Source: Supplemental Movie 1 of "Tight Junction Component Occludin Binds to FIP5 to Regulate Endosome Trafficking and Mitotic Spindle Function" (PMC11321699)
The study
The authors examine mouse mammary glands and the mouse mammary epithelial cell line HC11 with and without Ocln, and test what the protein does in epithelial branching and in cell division.

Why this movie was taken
It appears to belong to the time-lapse set following single dividing HC11 cells. Two panels are labelled: Control on the left, Ocln-/- (CRISPR knockout) on the right. Green is H2B-eGFP, a knock-in histone tag marking chromosomes. Red is most likely microtubules, labelled with the live dye SPY650-tubulin; the file itself does not name it, and the paper's other Control/Ocln-null movies use red for mCherry-FIP5, so this is not certain. The printed clock runs from 00:00:00 to 01:12:00, read here as h:min:s; about 25 distinct images would make this roughly 3 min apart. No scale bar is visible in the two frames seen.

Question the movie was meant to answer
How do the chromosomes and the red signal change over time in a control cell and in a cell without Ocln, and do the two differ?

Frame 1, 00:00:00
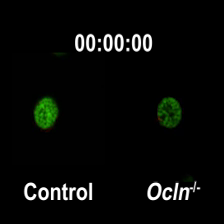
These are two HC11 mammary epithelial cells, one with Occludin and one without, each apparently about to divide. H2B-eGFP is built into nucleosomes, so it reports how the DNA is packed. The second signal is probably tubulin, which would show the centrosomes and later the spindle. In a normal division, chromatin condenses, the duplicated centrosomes separate, the nuclear envelope breaks down, and microtubules capture kinetochores, align the chromosomes and pull the sisters apart. Occludin is best known for sealing tight junctions, but in other epithelial cells it has also been found at centrosomes and linked to mitotic entry. The comparison therefore asks whether its loss changes the timing or geometry of division.

Both cells still have an intact nucleus, since the H2B is confined within a smooth oval boundary. Chromatin in the control is finely mottled and fills the nucleus, fitting late G2 or the earliest prophase. Chromatin in the knockout is more coarsely clumped around dark gaps, which could be nucleoli or early condensation; its dimmer H2B may only reflect expression or focal plane. The presumed tubulin is sparse, lying along the control's nuclear edge and in a small focus beside the knockout nucleus, possibly a centrosome. Neither cell has a spindle yet.

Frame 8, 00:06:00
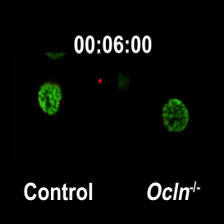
The control cell is moving into prophase: its chromatin is compacting into individual threads while the nucleus remains closed. In the first frame H2B was finely mottled and nearly continuous. It now forms coarse strands separated by dark clefts, and the nuclear outline has become slightly indented. Condensin activity downstream of rising Cdk1 probably drives this, shortening chromosomes before microtubules can reach them, though a shift in focal plane may sharpen the texture.

The knockout chromatin changes less, with more H2B collecting at the rim and in scattered clumps, so it could be early prophase or still G2. Its nucleus also remains intact.

The presumed tubulin focus stays on the same side of the knockout nucleus throughout, as a centrosome anchored to the envelope would. In the control, weak foci appear at changing places along the nuclear edge, possibly centrosomes moving or passing through focus; separation cannot be established. The bright spot far from the control nucleus cannot be assigned to this cell. No spindle has formed in either cell.

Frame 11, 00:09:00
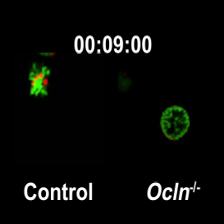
The control cell has entered prometaphase: its nuclear envelope has broken down within this three-minute step, exposing the chromosomes to the cytoplasm. H2B no longer fills a smooth oval but marks a ragged cluster of short, thick chromosomes, with arms projecting outward. The presumed tubulin has strengthened into a compact focus on one flank and a band running among the chromosomes, as expected if microtubules are invading the former nuclear space and beginning to capture kinetochores. The focus may be a spindle pole, but two opposed poles cannot yet be identified, and no metaphase plate has formed.

The knockout nucleus is still closed and has become rounder. Its chromatin has gathered into beaded strands along the rim, leaving the interior largely clear, which makes prophase, with chromosomes still tethered to the envelope, more likely than G2. Its weak presumed tubulin stays at the nuclear edge. This lag may simply mean the knockout began earlier in the cycle, so it does not yet show delayed mitotic entry.

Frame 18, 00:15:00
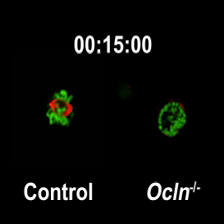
The control cell is turning its scattered microtubules into a two-poled spindle. Six minutes after its nuclear envelope was first seen broken down, two strong masses of presumed tubulin face each other, joined by curved bands around a dimmer centre. The chromosomes lie mainly to either side of the pole-to-pole axis, arms pointing outward. In other cells, prometaphase chromosomes form a similar ring around the young spindle, probably because dense central microtubules and chromokinesins push the arms outward while kinetochores make lateral contacts. The ragged outline shows that a tight metaphase plate has not yet formed.

The knockout cell remains in prophase, its H2B now in more distinct beads within a closed, slightly indented nucleus. The presumed tubulin brightened beside the indentation, then appeared as short wisps mainly on another side. Centrosomal microtubules may be growing and pressing on the envelope, but focal changes prevent tracking, so the earlier idea of a centrosome anchored on one side is now uncertain.

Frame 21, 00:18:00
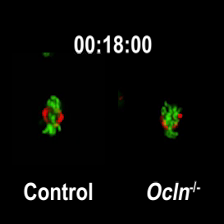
The control cell is drawing its chromosomes toward the spindle equator. Its two microtubule masses stay opposed at about the same spacing, while H2B narrows into a column across their axis and now crosses the formerly dim centre. Kinetochores are probably exchanging lateral contacts for end-on attachments, with CENP-E and chromokinesins helping to move chromosomes inward. Arms still splay at one end, so this is late prometaphase, not a finished metaphase plate.

The knockout cell has entered prometaphase: within this three-minute step its closed, beaded nucleus became a ragged cluster of separate chromosomes, so the envelope has broken down. The presumed tubulin strengthened at once into a compact focus on one flank and curved patches along the other flank and lower side of the cluster. These may be two forming poles, but a third patch leaves the geometry open. Breakdown came about nine minutes after the control's, so stages should be compared from that event; the offset alone shows no defect.

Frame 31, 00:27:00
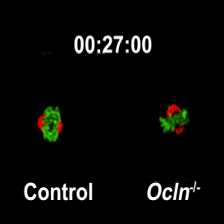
The control cell has probably just entered anaphase, about 18 minutes after its envelope was first seen broken down. Its chromosomes stayed in a ragged column across the spindle until the last three minutes. H2B then widened into two curved sheets, each against a pole, with strands still meeting at the ends around a dark centre. Separase has probably cut cohesin, letting shortening kinetochore fibres draw sisters poleward while arms trail. A plate tilting into view could also look hollow, but both poles remain visible at opposite sides.

The knockout cell has built a two-poled spindle, so its earlier third patch did not become a lasting third pole. Its chromosomes first splayed as a rosette around central microtubules, then opposed poles appeared and H2B gathered between them, arms still protruding. Measured from envelope breakdown, bipolarity by six minutes and congression by nine roughly match the control, so Occludin loss has not visibly delayed these steps here. The weaker lower pole may simply be out of focus.

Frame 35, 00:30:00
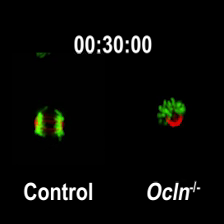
The control cell is now clearly in anaphase, confirming the earlier call: its sister chromatids have separated completely about 21 minutes after envelope breakdown was first seen. The H2B sheets now lie almost against the poles, with arm tips trailing inward and no chromatin bridging the gap. The sheets have moved apart much more than the poles have, so shortening kinetochore fibres (anaphase A) probably did most of the work, with modest spindle elongation. Thin fibres of presumed tubulin now span the cleared midzone, as expected of interpolar microtubules, which supports the tubulin reading.

The knockout cell, about 12 minutes after breakdown, is still in prometaphase without a plate. Its chromosomes fan outward from a single crescent of presumed tubulin, and the opposite pole is no longer visible. The spindle has probably tilted, taking one pole out of focus, but collapse toward a monopolar state could look similar. The earlier match in congression timing is therefore less secure.

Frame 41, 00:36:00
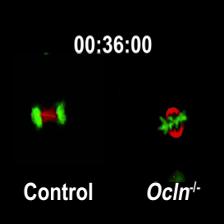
The control cell has moved into late anaphase and is building a central spindle between its chromosome sets. The sister sets are about a quarter farther apart and have packed into smoother plates. The presumed tubulin has faded at the poles and strengthened between the plates, first as parallel fibres, then as a narrower, waisted bundle. Kinetochore fibres are probably disassembling while PRC1 and kinesins bundle and slide interpolar microtubules, as in other cells. The waist could mean a cleavage furrow is starting to squeeze the bundle, but no membrane is labelled.

The knockout cell is bipolar again, with its two crescents back at their earlier spacing, so the single crescent was more likely tilt than collapse. Its chromosomes already form an equatorial band. By 33 minutes, about 15 after breakdown, that band was as narrow along the spindle as the control's at the same stage, so congression has not visibly lagged. Some arms still stray. The poles stand about a third farther apart than the control's did before anaphase, though a tilted control spindle or unequal panel scale could explain that. At about 18 minutes after breakdown the control had probably begun anaphase; this cell has not. Its spindle checkpoint may still be active, but with one cell and three-minute steps the lag remains tentative.

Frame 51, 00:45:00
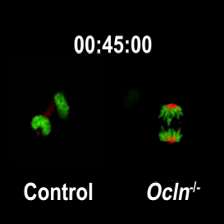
The knockout cell held its chromosomes at the spindle equator and then entered anaphase between 42 and 45 minutes. Its strays drew into a tidier plate by 42. Sister sets now fan back from opposite poles with arms trailing, fitting checkpoint release and cohesin cleavage by separase. The poles also moved apart by about two fifths, so spindle elongation accompanies the poleward movement. One chromatin projection reaches inward from one set, but it does not bridge the gap and may be only a long trailing arm. Clear separation comes about 27 minutes after breakdown, against 21 in the control. Most of that extra time was spent with the band already formed: it lasted from 33 to 42 minutes, whereas the control's equally narrow band gave way within three. A checkpoint waiting for a few last attachments could hold it, but no kinetochore is labelled, and the gap is only two three-minute steps in one cell.

The control cell is in telophase: its chromatin has become mottled and broader, as expected of early decondensation and nuclear reassembly. One chromatin mass curls around a faint polar focus, probably its centrosome. The midzone microtubules have dimmed and narrowed, consistent with furrow compression, while the division axis has turned about 40 degrees, perhaps as the daughters reposition among their neighbours.

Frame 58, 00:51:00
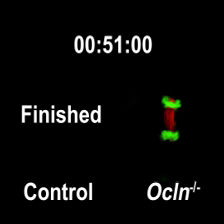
The knockout cell has moved from early into late anaphase, building a central spindle about 33 minutes after envelope breakdown; the control was at a similar stage at about 27. The roughly six-minute lag has therefore persisted without growing. Its sister sets moved about a third farther apart, mostly in the first three minutes, and drew in their arms. Sparse midzone fibres then thickened into a bundle, probably as interpolar microtubules were crosslinked.

A chromatin mass lagged beside the midzone at 48 minutes, clear of both sets, but is not visible now. It may have been a merotelically attached chromosome that later joined a sister set, as most lagging kinetochores do in human cells (PMC8629432), or it may have left focus; a micronucleus cannot be excluded.

The control was last seen at 48 minutes, when one daughter nucleus had nearly vanished from the focal plane. A bright wedge of presumed tubulin touched the other and tapered toward its faint sister. The pair had probably tilted, so the bundle's sudden brightness and taper may reflect the plane cutting along it obliquely. It fits microtubules gathered toward a midbody but does not show furrowing by itself. The authors now mark this cell "Finished"; abscission itself was not seen.

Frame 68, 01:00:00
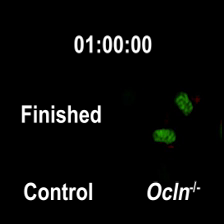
The knockout cell has passed through telophase, turning its midzone bundle into a narrow bridge and its chromosome plates into daughter nuclei. Midzone microtubules first strengthened and narrowed, then thinned further by 57 minutes, as expected if a furrow was squeezing them toward a midbody. Only a trace remains now. Such an abrupt loss may be partly focal, as a neighbouring nucleus also appeared and faded, so it does not show abscission.

H2B has dimmed and spread from compact plates into mottled ovals, fitting decondensation inside re-forming envelopes. Each nucleus keeps a small focus of presumed tubulin on its outer side, probably its centrosome. The division axis has turned about 30 degrees, much as the control's did.

Mitotic exit has kept the control's pace. One chromosome set curled around its polar focus at 54 minutes, nine minutes after clear sister separation, the same interval as in the control (30 to 39). Counted from envelope breakdown that is 36 minutes against 30, so the earlier six-minute lag has neither closed nor grown. No lagging chromatin or micronucleus is visible between the nuclei.

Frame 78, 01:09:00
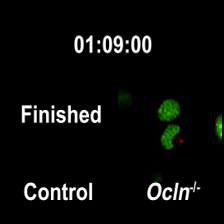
The knockout's daughters are leaving telophase and rebuilding interphase nuclei, about 51 minutes after envelope breakdown. One nucleus has swollen and rounded, its H2B now finely mottled, as expected when resealed envelopes import protein and chromatin decondenses. Part of its apparent growth came in one three-minute step, when its tubulin focus also disappeared, so it probably turned its broad face into view as well. Its sister has instead bent into a kidney shape around a strengthened focus of presumed tubulin. This signal spread along the nuclear edge at 63 minutes, then became compact from 66 minutes, fitting a centrosome regrowing an interphase array, which may be indenting the soft new envelope. The control's chromatin curled similarly, so the shape is not specific to Occludin loss.

The nuclei drew together by more than two fifths up to 66 minutes, almost touching, and have since eased slightly apart, leaving them about a third closer than at 60. The indented one turned so that its focus faces sideways rather than away from its sister. The daughters are probably re-spreading, with microtubule or actomyosin forces repositioning their nuclei. The last midzone trace is gone, but without a membrane marker neither abscission nor its failure can be established. No micronucleus is visible.

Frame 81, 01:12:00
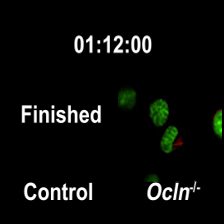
The knockout's daughters are still settling into interphase, about 54 minutes after envelope breakdown. The bent nucleus has partly straightened into a bean, its deep notch now shallow, probably as the nucleus expands and its new lamina stiffens. The presumed tubulin beside it has opened from a compact spot into a fan of short fibres, some reaching the nuclear edge. This fits a centrosome growing an interphase array and favours tubulin over FIP5-bearing vesicles. The sister nucleus has shifted sideways and become oval, with a slightly coarser H2B texture. Because neighbouring nuclei brightened too, a focal change may account for some of these differences, and the texture need not mean recondensation. The nuclear centres have moved apart again, by about a tenth in this step and nearly a third since their closest approach at 66 minutes, so that approach was temporary.

Across the movie, both cells built bipolar spindles and separated their chromosomes. The knockout formed its equatorial band as promptly as the control but held it longer, reaching clear anaphase about six minutes later after breakdown. One cell per genotype cannot establish an Occludin effect, and abscission remains unresolved.

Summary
Each HC11 cell ran one division, packing its DNA, building a two-poled microtubule spindle, parting the sisters and starting to rebuild nuclei. The presumed tubulin signal followed that cycle: sparse beside intact nuclei, strong at the poles, then bundled between the separating chromosomes.

The control's chromatin condensed by 6 minutes and its nuclear envelope had broken down by 9. A bipolar spindle stood by 15, probable anaphase began by 27, and sister sets were clearly apart by 30. A central spindle followed at 36 and telophase at 45. At 48 one daughter had left the focal plane; the panel reads "Finished" at 51.

The knockout stayed in prophase until 15 minutes and broke down its envelope by 18. It became bipolar by about 24 and held its chromosomes in an equatorial band from 33 to 42, with anaphase by 45. Midzone microtubules bundled at 51 and narrowed by 57, and the daughters' chromatin loosened from 60 to 72. The daughter nuclei approached until 66, then moved apart again.

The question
The movie partly answers it. In both cells, chromosomes condensed, gathered between two poles, separated and decondensed, while presumed tubulin moved from poles to midzone. Fibres spanning the control's midzone at 30 minutes, and the knockout's bundle at 51 and fan at 72, favour tubulin, although the dye's identity is unconfirmed.

The main difference is how long the knockout waited with its chromosomes aligned. Both cells had equally narrow bands about 15 minutes after breakdown. The control entered anaphase within three more minutes; the knockout took at least nine. Clear anaphase came about 21 minutes after breakdown in the control and 27 in the knockout. Three-minute sampling leaves the true gap anywhere from near zero to about 12. The lag then persisted without growing: one chromosome set curled around its polar focus nine minutes after clear separation in both cells. The knockout spindle was also about a third longer before anaphase, though tilt or unequal panel scale could explain this. Its later mitotic entry may reflect only its starting stage.

Other work makes a delay plausible: Occludin-deficient neural progenitors have more cells in prometaphase and metaphase (PMC6890460). Companion movies are captioned as failed metaphase, abnormal nuclear division or abnormal cytoplasmic division; this knockout cell shows no failure to align or separate its chromosomes, while its cytoplasmic division cannot be seen. One cell each and one visible focal plane cannot establish an Occludin effect.

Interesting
The knockout spindle showed only one pole at 30 minutes, then two again at 33, at the same spacing as before. Tilt is therefore more likely than transient collapse (moderate confidence). It could mean weak cortical anchoring: Occludin binds NuMA, and its loss thinned astral microtubules in human stem cells (PMC6890460). Three-dimensional imaging of centrin, with NuMA or LGN staining and Occludin re-expression, would test this.

A chromatin mass lagged beside the knockout's midzone at 48 minutes and was gone by 51, with no micronucleus seen later. It could be a merotelically attached chromosome that was corrected, as most are in human cells (PMC8629432), or it may have left focus (low confidence). Counting laggards with kinetochore markers, and micronuclei across many divisions, would show whether it is rare chance.

One knockout daughter nucleus bent around a tubulin focus by 66 minutes and partly straightened by 72. A centrosomal array may press on a soft new envelope (moderate to low confidence). Control chromatin also curled, so this may be normal. Labelling lamin and pericentrin, and briefly depolymerising microtubules after anaphase, would test it.

